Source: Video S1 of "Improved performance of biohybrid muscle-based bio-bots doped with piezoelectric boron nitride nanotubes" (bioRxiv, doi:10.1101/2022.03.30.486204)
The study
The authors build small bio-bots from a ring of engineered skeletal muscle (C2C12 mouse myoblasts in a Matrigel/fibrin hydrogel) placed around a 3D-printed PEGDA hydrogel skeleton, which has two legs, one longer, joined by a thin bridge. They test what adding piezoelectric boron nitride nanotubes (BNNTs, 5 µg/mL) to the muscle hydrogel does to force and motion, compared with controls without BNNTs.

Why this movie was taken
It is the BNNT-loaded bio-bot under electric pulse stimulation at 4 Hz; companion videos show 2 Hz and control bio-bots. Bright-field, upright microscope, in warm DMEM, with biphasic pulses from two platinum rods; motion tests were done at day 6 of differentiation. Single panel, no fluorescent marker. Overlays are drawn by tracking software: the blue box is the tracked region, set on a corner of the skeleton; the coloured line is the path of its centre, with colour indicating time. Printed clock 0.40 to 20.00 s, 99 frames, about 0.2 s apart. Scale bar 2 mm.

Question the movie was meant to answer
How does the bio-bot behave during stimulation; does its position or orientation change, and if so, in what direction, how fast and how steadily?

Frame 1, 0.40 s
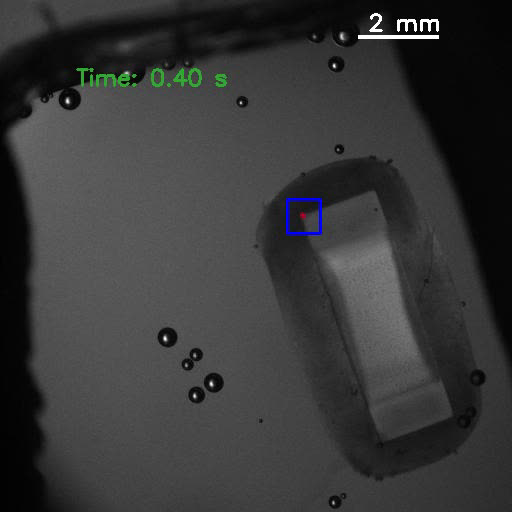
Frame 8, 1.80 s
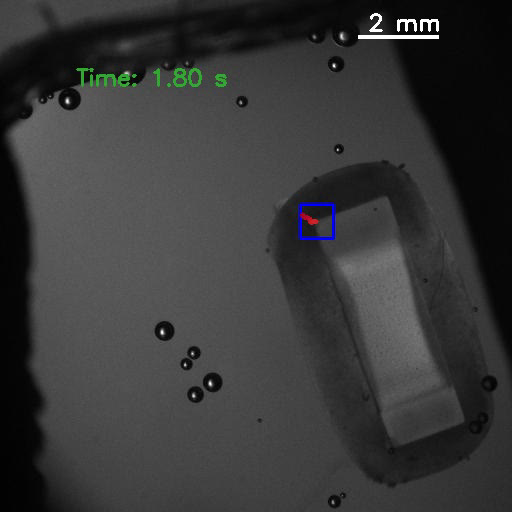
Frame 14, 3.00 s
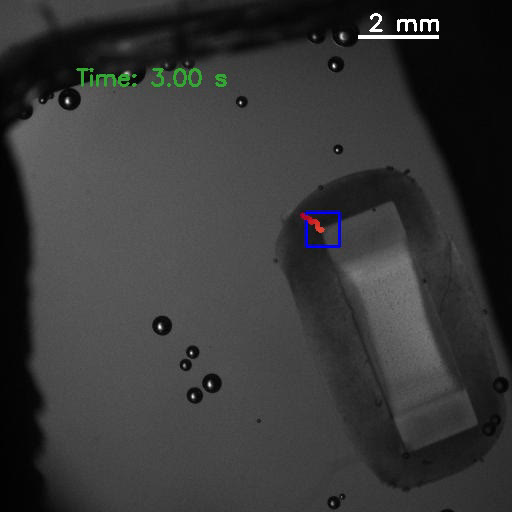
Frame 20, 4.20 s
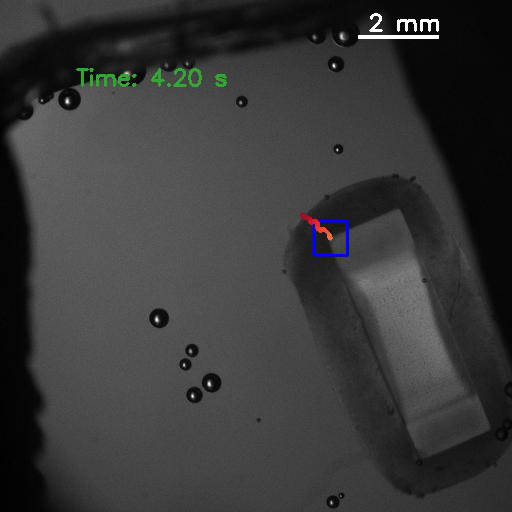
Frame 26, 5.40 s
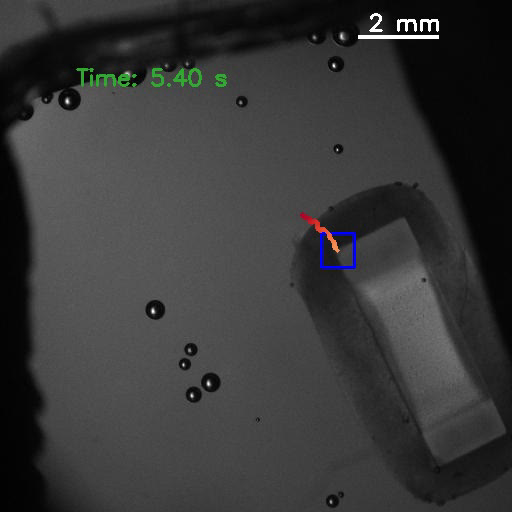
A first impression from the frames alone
The bot advances further per pulse than the visible shortening of its leg spacing. The frames show travel of about 0.23-0.25 mm/s. At 4 pulses per second that is about 0.06 mm per pulse. The leg spacing, seen from above, swings only about 0.03-0.035 mm. A simple grip-and-slip ratchet should gain at most about one stroke per twitch, so the bot covers nearly twice what the visible stroke allows. The summary's comparison with the control sharpens this, because that bot's legs pulsed at least as much yet it travelled far less. Stroke size therefore does not appear to set speed. Possible explanations (inference): the legs tilt as the bridge bends, so the feet sweep further than the top face seen here; the twitch peak is missed or blurred at 5 frames per second; the bot glides between pulses on a low-friction contact; or a non-muscle force adds to the drift. If BNNT loading changes anything here, foot contact or leg tilt may matter as much as twitch size.

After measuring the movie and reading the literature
Excess step per pulse is mostly a top-view effect
The muscle robot moves about 63 µm per electrical pulse while its leg tops, seen from above, come together by only about 3 µm, but its muscle ring shortens by about 61 µm per pulse, so an ordinary one-step-per-twitch walk could account for the travel, although the feet themselves cannot be seen.

Two tests that would settle this, a side view of the feet and a stop in the pulses, are not in the movies. What follows is what the top view allows.

A bio-bot that takes one grip-and-slip step per twitch should gain at most about one stroke per pulse. The first reader saw about 60 µm of travel against a 30-35 µm change in leg spacing.

The travel is real: 2219 µm in nine seconds, about 62-63 µm per pulse, over a still chamber with surface bubbles drifting slightly the other way in x. The leg-spacing figure is not: the leg tops approach by only about 3 µm. The tracker recovers an injected 31.7 µm and finds 73 µm in the 4 Hz control.

The muscle supplies the missing stroke. In skeleton coordinates the ring's two ends move in antiphase at the pulse alias, so the ring shortens by about 61 µm per twitch, or 67 µm with a second, less even pair of patches. That is about equal to the advance. The leg tops are the ends of the bridge and the feet hang below the ring, so bending would tilt the legs and sweep the feet. The sweep is inferred; a related paper uses the same bending geometry.

Ring motion far exceeds leg-top motion in 3 of 4 movies, and advance does not clearly exceed ring shortening in any of 4. At 2 Hz the BNNT bot gains 61 µm in one jump per pulse, with 3-4 µm at the leg tops and 101 µm at the ring; the control gains 43 µm, with 16 and 61 µm. The exception is the 4 Hz control: tops and ring both move about 70 µm, yet it gains 9 µm, because one leg slides out and back while the other moves little.

So part of the reader's inference survives: across these four recordings twitch size does not order speed. Why is untested. It cannot be tied to BNNTs, since at 2 Hz the control's yield (0.7) is no worse than the BNNT bot's (0.6). The paper credits force.

Against a clean reading, S1 travels 43° off axis, turns, and is weakly locked to the pulses (R2 0.23 against 0.85 in S2). A yield near 1 leaves no room for slip unless the feet sweep further than the ring shortens. Some passive slide is not excluded.

Separately, the paper's '4 Hz' control example matches the movie labelled 2 Hz in view, in speed (80 vs 79 µm/s) and in a 1.87 Hz pulse signal; a label may be wrong.

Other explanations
1) Twitch peak missed or blurred at 5 fps: about 5% as main cause. Aliased sampling covers the pulse cycle and finds 61 µm of ring motion; exposure time is unknown.
2) Gliding between pulses: about 10% as main cause. S2 is near still between jumps, but S1 is weakly locked and its frame steps vary 2-106 µm.
3) Non-muscle drift (flow, tilt): about 10% as main cause, more as a contributor in S1. For: off-axis, turning, irregular travel. Against: surface bubbles drift little and the other way in x (surface only); frame intervals near zero occur; S2 travels in another image direction. Not excluded without a pulse-off segment.
4) BNNT-specific foot contact: not testable, one recording per condition; the one matched pair at 2 Hz shows no difference in yield (0.60 BNNT, 0.70 control).
5) Tracker or camera artefact: unlikely, given static chamber edge, injection, and S3 positive control.

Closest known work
Nearest paper opened: PMC9417571 (passages), multi-actuator light-controlled biobots. Same: beam-and-leg skeleton, force from beam bending with θ = arcsin(leg displacement / leg length), so legs tilt as the beam bends; strong passive force alters foot contact and friction and harms speed and directionality. Differs: muscle strips, light, no BNNT, no comparison in the passages read of advance per pulse with top-view shortening. What is left as new is only the measured dissociation between leg tops and ring, and the spread of yields over four recordings. Not opened: Cvetkovic 2014, tried as PMC4104884, unavailable (known only through the source); PMC5476614 and PMC13658790 (openings only). Five searches, so absence elsewhere is weak evidence.

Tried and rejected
Leg-spacing swing of 30 µm in S1: absent. Dish or camera motion: absent. Folding S1 steps at exactly 5 frames: weak; pulse aliases imply about 5.1-5.35 fps, so the clock is a few per cent off. A left-side patch in S1 moves with the top ring end. The fitted ring measurement for S4 and S3 did not complete; S4 was rerun (25 frames), S3 read from raw values (28 frames, dark ring). Chamber right-edge patch was unusable (blurred, ±1.5 px). Checks returned nothing and were rerun.

